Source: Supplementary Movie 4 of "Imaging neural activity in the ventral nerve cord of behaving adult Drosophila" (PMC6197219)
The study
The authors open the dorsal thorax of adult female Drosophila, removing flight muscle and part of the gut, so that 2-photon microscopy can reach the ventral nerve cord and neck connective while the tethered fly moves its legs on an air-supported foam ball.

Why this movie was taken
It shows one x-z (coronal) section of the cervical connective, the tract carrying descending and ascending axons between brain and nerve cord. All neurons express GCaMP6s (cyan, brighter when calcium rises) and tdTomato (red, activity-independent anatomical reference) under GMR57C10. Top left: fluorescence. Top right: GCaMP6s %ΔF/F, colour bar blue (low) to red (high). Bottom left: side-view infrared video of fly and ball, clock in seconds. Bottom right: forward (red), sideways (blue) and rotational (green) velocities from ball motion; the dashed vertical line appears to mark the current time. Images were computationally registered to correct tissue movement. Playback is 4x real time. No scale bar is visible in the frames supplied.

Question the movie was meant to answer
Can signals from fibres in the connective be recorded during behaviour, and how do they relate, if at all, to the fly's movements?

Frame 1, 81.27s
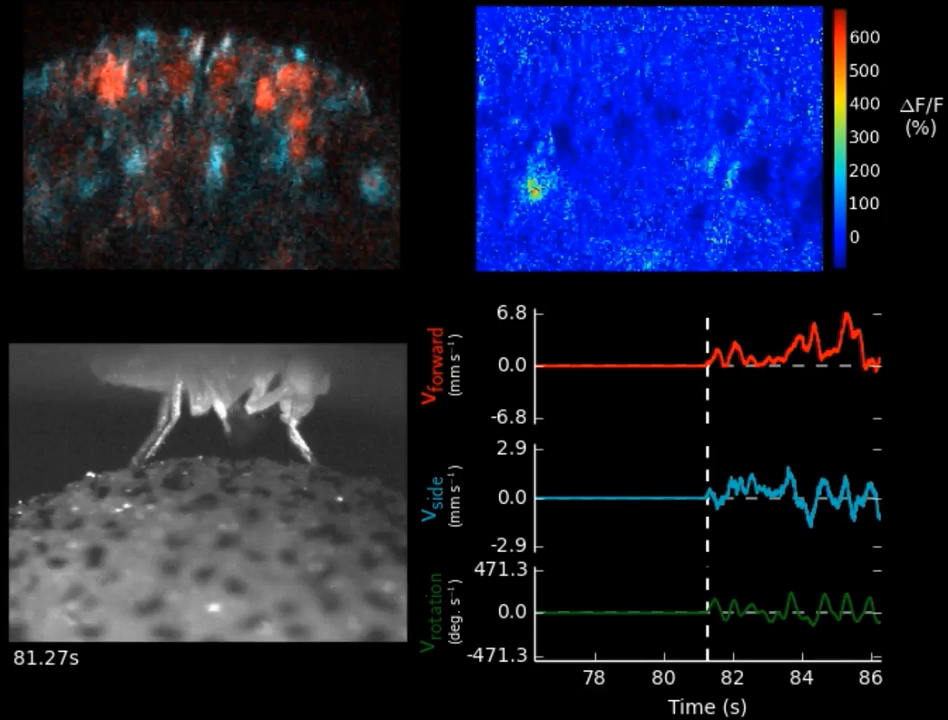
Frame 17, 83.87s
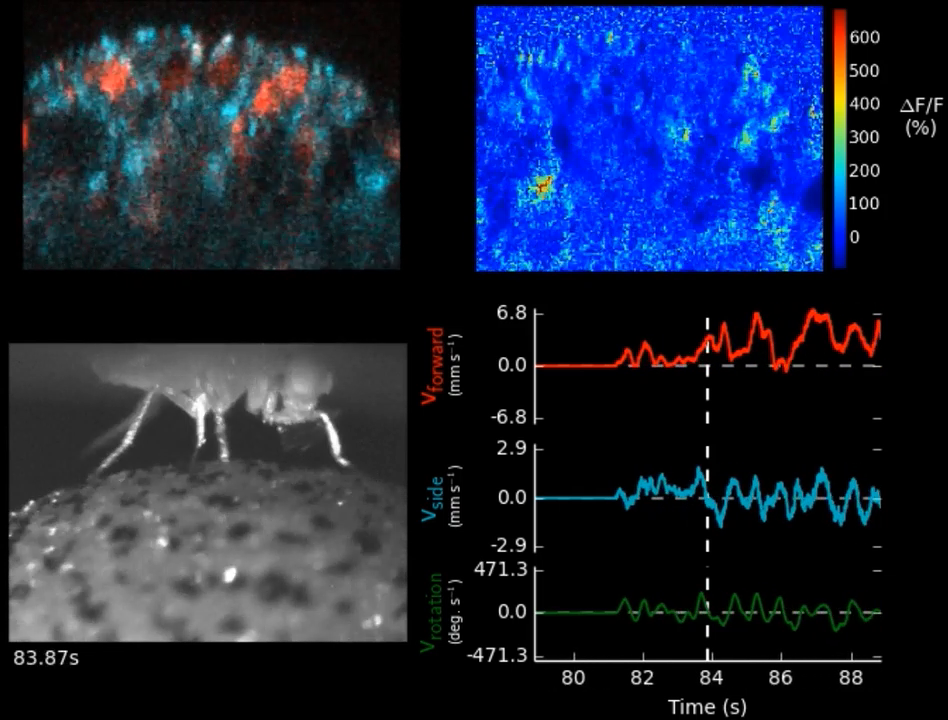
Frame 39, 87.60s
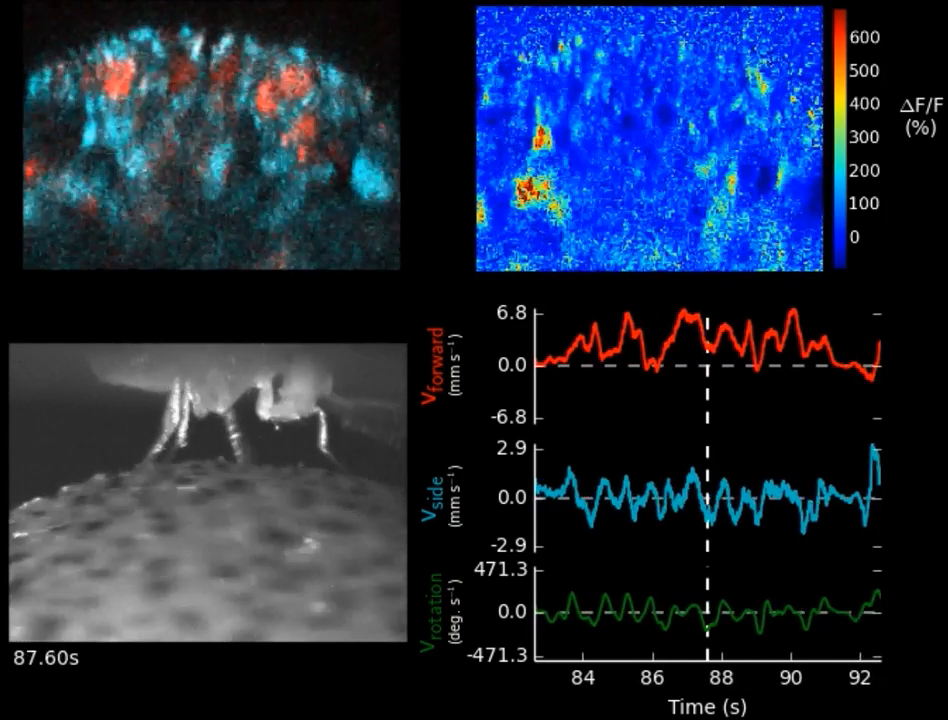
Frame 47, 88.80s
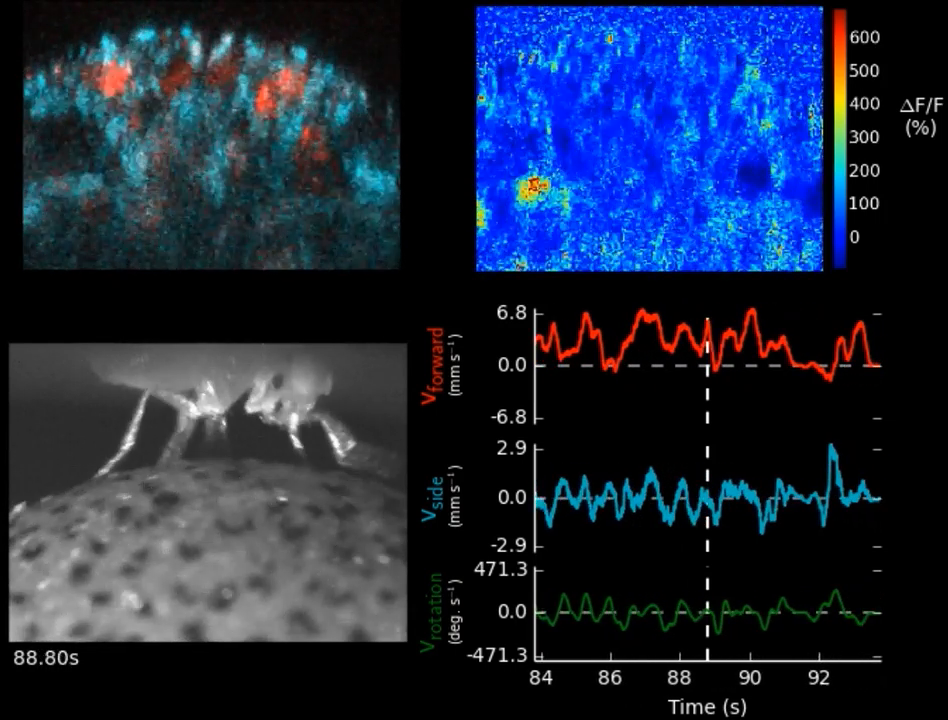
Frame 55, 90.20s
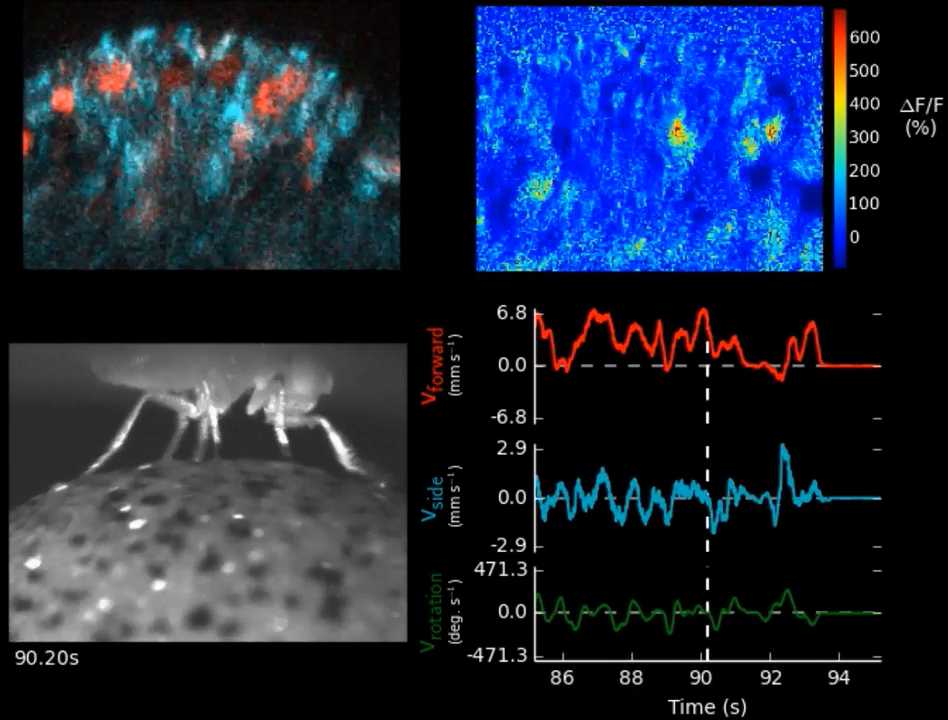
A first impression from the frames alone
The connective switches between a resting and a moving position, and the strongest ΔF/F cluster mostly reports where a bundle lies. Seen: at rest (95.86s, 98.46s, 128-137s) a bundle bright in both labels sits at the lateral edge, the tdTomato profile opposite is usually compact, and the cluster is absent or weak. During movement (87.60, 93.47, 100.16, 149.93s) the bundle lies more medially, the opposite profile becomes an elongated array, and the cluster exceeds about 400-600%. The notes report tdTomato at the cluster rising four- to fivefold at 100.09s and falling to about a third at 86.34s. Established: tdTomato does not respond to calcium, and GCaMP6s cannot vanish within one image step. Inference: leg, neck or body muscles, or haemolymph pressure, move the tract reproducibly, and a fixed-pixel baseline turns arrival of the bundle into apparent activity. The repeated return to similar layouts, on top of registration, makes this more than random jitter.

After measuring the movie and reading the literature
Brightest neck-cord signal mostly tracks tissue position
In the one fly filmed here, the cross-section of the neck nerve tract rearranges when the legs move, and the brightest "activity" spot appears in 80 of 106 moving images with the rearranged layout but in 0 of 22 moving images with the resting layout, so it mainly reports which tissue lies under those pixels.

First, what could not be tested: no calcium-insensitive GFP control, no unregistered Movie 4 images, and no reliable bundle-tracked ratio, because the left bundle could not be followed. Some real calcium signal in the cluster therefore cannot be excluded.

The observation holds in this one fly. At rest, bright bundles lie at the lateral edges and the right tdTomato profile is compact. During leg movement the right bundle lies more medially, the profile becomes a string, and a cluster near the left edge exceeds 400%. Intermediate layouts exist, so it is not a clean two-state switch.

Does the cluster report activity or place? Measuring layout only from tdTomato in the opposite half of the tract, I found the cluster above 200% in 80 of 106 moving images with the moved layout, 0 of 22 moving images with the resting layout, and 0 of 145 still images with the resting layout. That layout predicts the cluster in held-out time blocks (R2 0.82) better than leg motion (0.54) or slow core GCaMP (0.10). Of 25 entries, 21 were one-image jumps; local tdTomato rose in 23 and core GCaMP in 2. Green bleed into red does not explain it (all). The cluster is chiefly positional, about 90% likely.

Measurements against: 26 of 106 moved-layout images lack the cluster; GCaMP rises more than tdTomato; and my earlier impression that the cluster was brightest at low calcium disappears once core GCaMP is corrected for its own dip. Layout does not explain the whole map either: median R2 is 0.16 over all pixels.

Mechanism is inferred. The tracked right structure loses about fivefold in red, so different tissue probably enters the section rather than one bundle sliding. What pulls the tract is untested.

No other movie reproduces the full effect. Movie 15's raw A1 axons shift together with leg movement, without narrowing; Movie 3's hotspot is partly layout-driven; Movie 5's raw images shift with overall GCaMP, but registration removes that global shift.

The paper states that the cord moves and deforms, and corrects it. Its only still of this view is Fig. 1g, and Supplementary Fig. 4 tunes registration on horizontal data. Neither says that Movie 4's brightest spot is positional. The later paper from the same preparation reports large movement-related ROI translations. What remains is a counted example of a recognised artefact: a caution for reading this movie, modest as biology.

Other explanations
Movement-locked calcium as main source: about 7%. For: cluster follows speed (rho 0.67), GCaMP/tdTomato rises. Against: 0 of 22 moving/rest-layout images, one-image falls against a GCaMP6s half-decay of 1.14 s (paper's value).
Registration creates the displacement: about 10% as whole source, plausible contributor (this overlaps the best explanation; both are artefact). For: warped border at frame 442; lambda 5000, gamma 50 were not among the optimised horizontal settings in Supp. Fig. 4. Against: Movie 15, described as raw images, shows movement-linked A1 shifts (left x 66->60, y 44.3->36.3; right x 47.4->42.8, y 53.5->46.0; L-R rho 0.70 x, 0.91 y).
In-plane sliding of one bundle: about 20%. For: lateral bundles look more medial. Against: colour/tdTomato mismatch. Through-plane motion is not proven either: Movie 15 coronal red peaks barely change (48.5->50.9; 90.2->88.2), though axons running along the sliding axis would not reveal it; visible horizontal axon area falls 1370->1008 px, consistent with motion out of that horizontal plane.
Saturation, repeated frames, bleaching: below 2%.
Position set by speed: no support; in the 82-91.5 s bout rho -0.13, p 0.40, n 43 images.

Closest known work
Nearest opened: PMC6197219 (source): same phenomenon class, cord deformation in behaviour and its correction; it does not say the strongest Movie 4 signal survives registration as a positional effect. That specific, counted demonstration is all that is left as new.
PMC10076225 (opened, passages): same preparation; AxoID used because of 'large movement-related ROI translations and deformations' in the connective. Same displacement; tracked sparse ROIs rather than fixed pixels.
PMC9605690 (opened, passages): descending populations in the connective, red-channel registration then green dF/F; same problem, no layout test in passages read.
PMC9411199 (opened, passages): pan-neuronal connective registered for deformation and translation; different question.
PMC9518861 (search abstract only): motion artefacts mimic neural signals, two-channel correction; generic principle.
PMC7318612 (search abstract only): z-motion correction with a second colour in mice.

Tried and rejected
Bundle-tracked ratio: left bundle ambiguous when moved, so not obtained. 'Moved layout at low calcium is brightest': withdrawn, core GCaMP dips with layout. Layout as explanation of the whole map: rejected, median R2 0.16 for layout v 0.20 for core across all pixels; 0.48 v 0.15 in 114 of 5808 hot pixels. Speed dependence: none found. Symmetric narrowing of the tract as a general rule: not supported by Movie 15 (83 to 85 px). Residual global shift after registration in Movie 5: none (<=0.2 px), so failure there is not shown. Velocity decoding at the wrong cursor column redone; memory failure rerun.

